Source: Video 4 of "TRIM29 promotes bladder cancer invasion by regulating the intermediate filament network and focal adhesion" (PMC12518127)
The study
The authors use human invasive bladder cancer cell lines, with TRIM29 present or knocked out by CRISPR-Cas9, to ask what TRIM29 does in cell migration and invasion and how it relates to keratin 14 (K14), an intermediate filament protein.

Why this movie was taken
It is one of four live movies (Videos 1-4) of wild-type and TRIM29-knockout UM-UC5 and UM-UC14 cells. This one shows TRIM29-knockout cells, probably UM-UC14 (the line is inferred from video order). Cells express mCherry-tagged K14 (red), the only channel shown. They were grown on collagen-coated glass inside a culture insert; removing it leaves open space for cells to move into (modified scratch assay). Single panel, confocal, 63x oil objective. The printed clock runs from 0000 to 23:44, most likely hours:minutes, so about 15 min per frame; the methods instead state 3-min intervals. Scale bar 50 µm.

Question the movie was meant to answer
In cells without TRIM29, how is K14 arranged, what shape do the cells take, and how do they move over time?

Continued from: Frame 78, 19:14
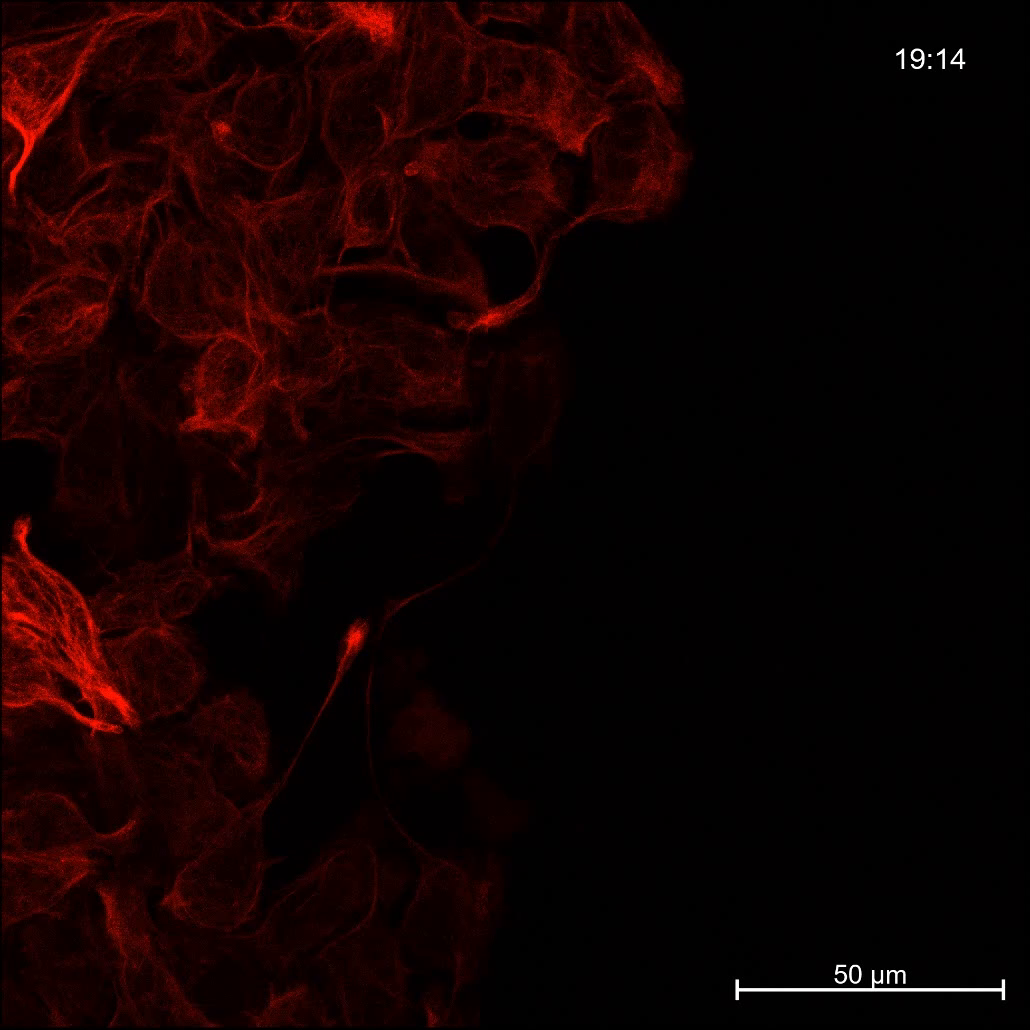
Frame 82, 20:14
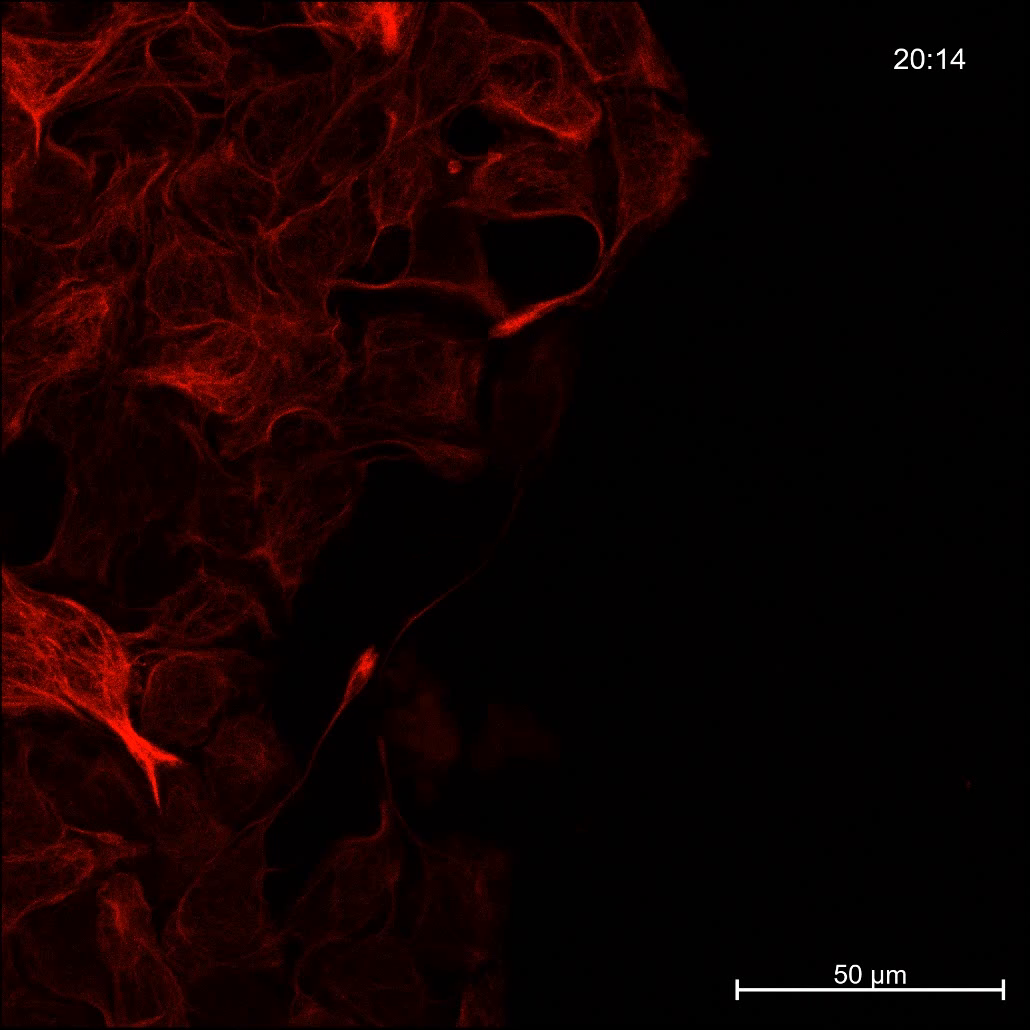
The K14-dense knockout cell resolves its apparent tug-of-war by committing to one end. Its upper tip tapers by 19:29 and is absorbed by 19:44, and the inland K14-free space extends into the vacated ground. Its parallel cables then converge into one stout bundle that advances roughly 12-16 µm and forks by 20:14. This suggests the upper anchor failed, letting contractile force and keratin align toward the surviving adhesion; the fork probably marks two attachment sites.

The former spindle cell instead draws its K14 into an inland-pointing band, so it has probably repolarized away from the gap.

The upper strap bows about 11 µm farther outward and the space behind it doubles to roughly 20 µm wide, while the tip gains only 3 µm as a small spike. The cells it joins are probably moving apart.

The outer thread loses its middle by about 19:44. Its lower part survives as a spike drawing up a cell corner, while its upper part now meets the crossing cell's bulb, possibly a new contact or only overlap.

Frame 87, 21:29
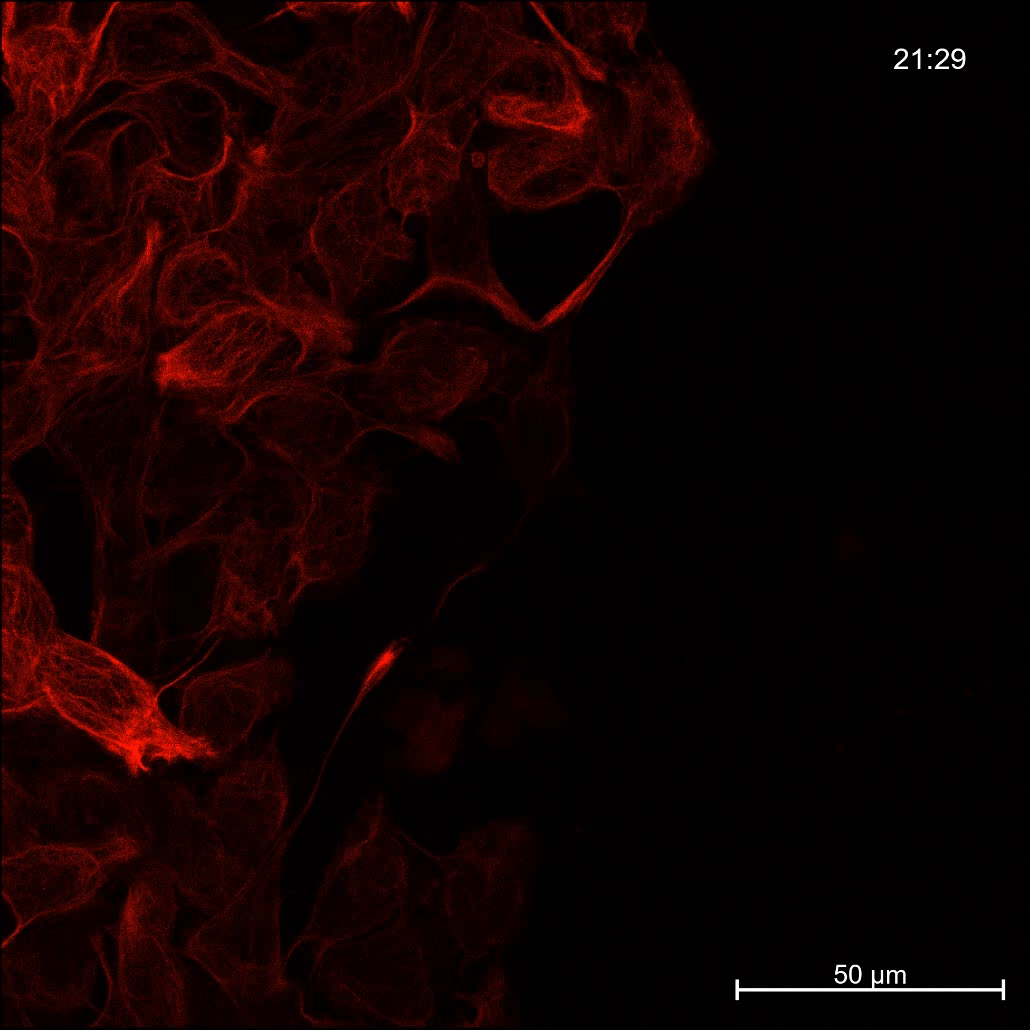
The K14-dense knockout cell loses its narrow leading grip and replaces it with a broad one. Its forked bundle sheds the side tine by 20:59, then the main spike shortens between 20:59 and 21:14. By 21:29 a frayed foot has spread about 6 µm farther toward the gap, while the body becomes an elongated K14 cage. Probably one concentrated adhesion failed and several smaller ones share the load. Behind it, its contact with a neighbour is drawn into a thin thread as K14-free space opens beside that cell.

The former spindle cell's inland end blunts and slips back about 5 µm, which weakens my suggestion that it had repolarized inland.

At the front, the upper strap straightens as its lower junction moves about 8 µm outward, suggesting renewed tension, yet the tip loses its spike and gains almost nothing. The outer thread separates visibly from the crossing cell's bulb, so their meeting was brief or only overlap. The lower spike is withdrawn too, while the lower margin gains 4-5 µm.

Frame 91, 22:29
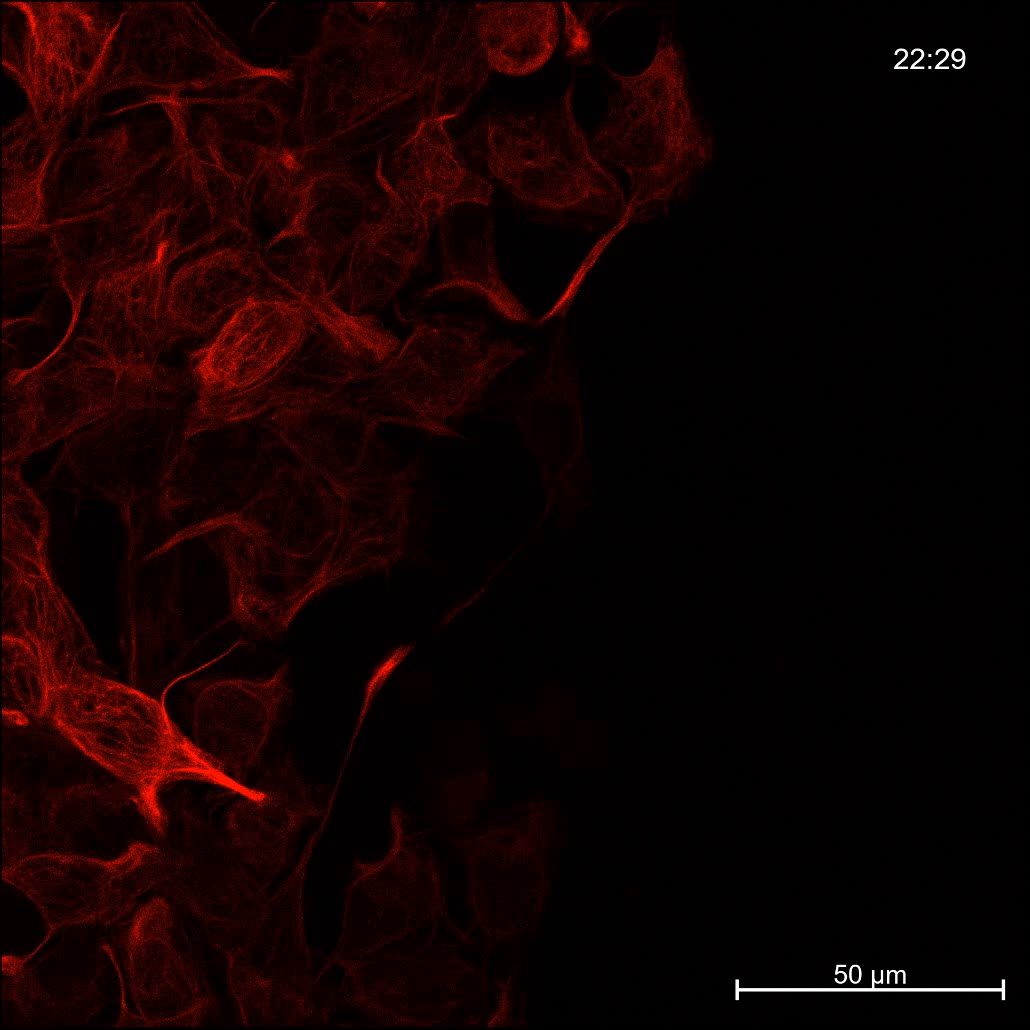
The K14-dense knockout cell refocuses its grip: its broad foot was brief, converging by 21:44 into a spike that advances about 12 µm by 22:29, while a side prong lengthens almost as far. Fibres running from the nuclear cage into both suggest traction shared by two anchors, probably through actomyosin. Its rear thread lengthens but curves smoothly, so it is probably no longer taut.

At the upper front, a K14 band behind the tip cell shifts inward along the edge and by 22:29 frames a round body about 13 µm across. The cable beside it shortens to a stump and K14-free spaces open on both sides. Contractile recoil or mitotic rounding could explain this; no daughters are visible. The tip stays put, still held to its strap.

The former spindle cell's inland end slips another 7-8 µm gapward, leaving a nuclear cage, so inland repolarization now looks wrong. Along the break, a neighbour spreads about 8 µm and gathers K14 into a concave marginal arc, while the bulb and outer thread barely move.

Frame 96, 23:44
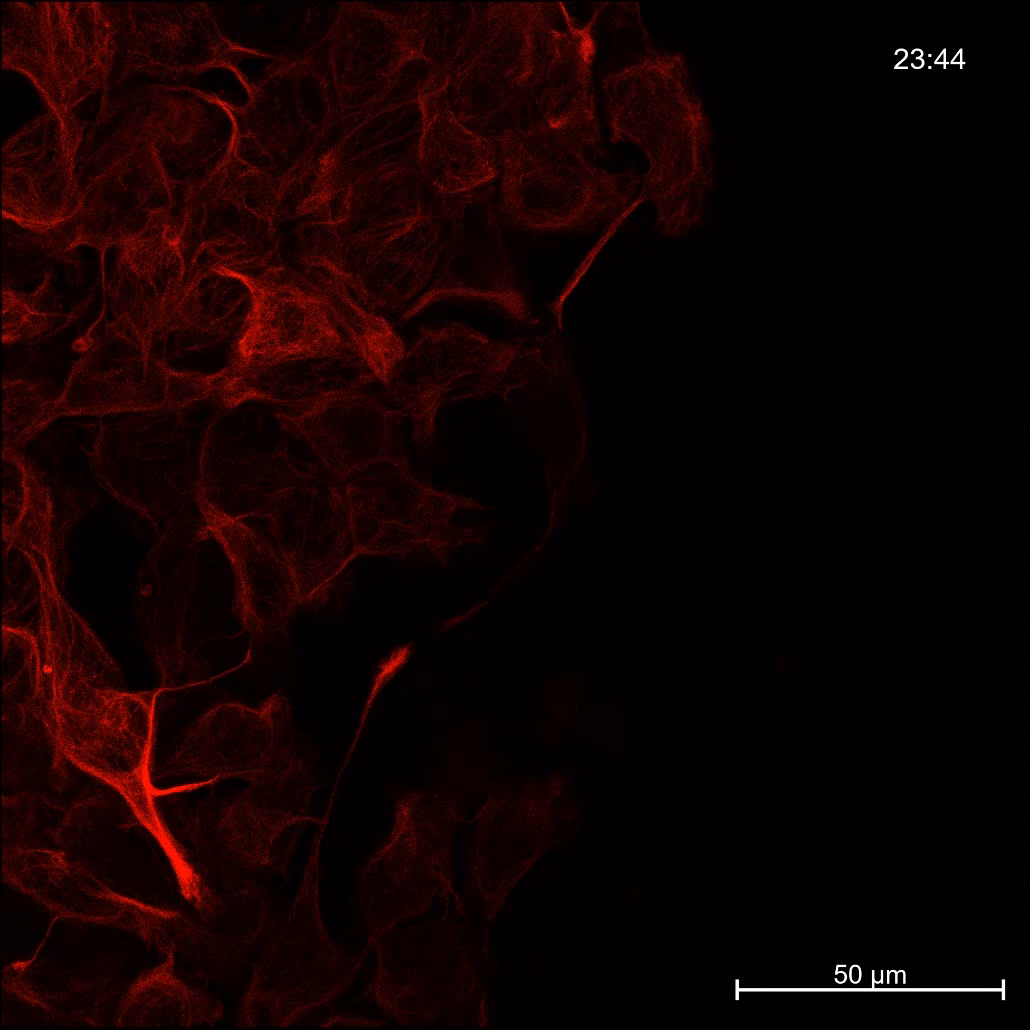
The K14-dense knockout cell now switches anchors. Its side prong lengthens about 15 µm into the dominant bundle by 23:44, while the former main spike shortens about 9 µm and thins into a spur. A neighbour's K14 cable meets the prong tip by 22:44, hooks round it until 23:29, then straightens and separates, so this contact lasted about 45 minutes. The cable along the cell's gapward side straightens in line with the new bundle by 23:29, suggesting that load now runs there. The rear thread is straight at 23:14 but bends again by 23:29, so it probably carries little.

Along the break, the neighbour with the concave arc converts that edge into several K14-tipped points and advances about 14 µm, while the bulb and outer thread stay put.

At the upper front, the rounded body probably divides. By 22:44 its diffuse K14 is drawn into two lobes with a cleft between them, and by 23:14 two adjoining K14 bodies, each with a bright spot at one end, lie there before merging into the mesh. Without a DNA marker, contraction beside an overlapping neighbour remains possible. The tip stalls and the lowest margin slips back about 6 µm.

To the end, these cells keep filamentous K14 and remodel it within minutes, but advance unevenly; whether this reflects TRIM29 loss needs the wild-type comparison.

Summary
These bladder cancer cells without TRIM29 move into open collagen as a loosely joined sheet, continually remodelling a filamentous K14 network. Unseen actomyosin probably supplies the force, with K14 lining up along tension. Early on (0000-05:00) links between cells stretched and parted, and one front cell snapped back about 15 µm by 03:44, so the sheet gained little. The front then moved fastest, at about 06:15-09:30, through K14-lined pointed corners, while cells behind lagged and spaces opened among them. The upper leading edge, held by successive cells, advanced about 53 µm by 11:59 but only about 18 µm more by 23:44, averaging near 3 µm/h. As the front slowed, cells behind it rearranged and the break between the two groups partly closed and reopened. At least four times a rounded cell gave way to two K14 bodies, probably divisions (05:59-06:29, 09:29-09:44, 16:59-17:29, 22:29-23:14). From 19:14 a bright K14-dense cell at the inland end of the break gathered a fan of cables into one bundle, then switched its anchor.

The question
Without TRIM29, K14 still forms filaments: fine meshes, cages around probable nuclei, marginal arcs and straps, and thick cables (0000, 11:59, 23:44). Cells vary from broad and flattened to pointed, spindle-like or rounded, often with long K14 processes. They advance unevenly, with stalls, recoils and changes of leader, and partly lose contact with neighbours (07:44-09:29, 11:59, 19:14). The movie therefore answers the descriptive question clearly for this field, but the study's question about TRIM29 only partly. Video 3, probably the wild-type partner judging by video order, shows smaller, more separate cells, many with K14 in compact cages. Its outermost cells advance roughly 110 µm in the same time, against about 70 µm across this front. That fits slower, more sheet-like movement without TRIM29, but rests on one field each, and the genotype and cell line are inferred. With no actin, membrane or nuclear marker, it cannot show whether K14 causes the difference.

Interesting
First, the crossing cell keeps a bulb-tipped K14 process from about 08:59 to 23:44 with no lasting partner, and it reaches nearly 50 µm. It could be an adhesive or stalled protrusion, or a retraction tail. I am confident that it persists, not of its role. Imaging actin, paxillin and β4 integrin, then cutting it by laser, would help.

Second, the upright K14 bundle buckles before compacting (12:14-12:44), which suggests that keratin cables carry tension until an anchor fails, unless neighbours pushed its ends together. I am moderately sure. Laser severing, myosin inhibition and desmoplakin or integrin imaging would test this.

Third, a high K14 signal does not mark the leader: by the end the brightest cell sits inland, while dimmer cells hold the edge. In mouse breast tumour organoids, K14-positive cells lead invasion, yet deleting K14 does not stop it (PMC11161601), so K14 may mark a cell state rather than drive movement, or tagged K14 may not report total K14. I am unsure. Endogenous tagging, tracking and mixed cultures with wild-type cells would test it.

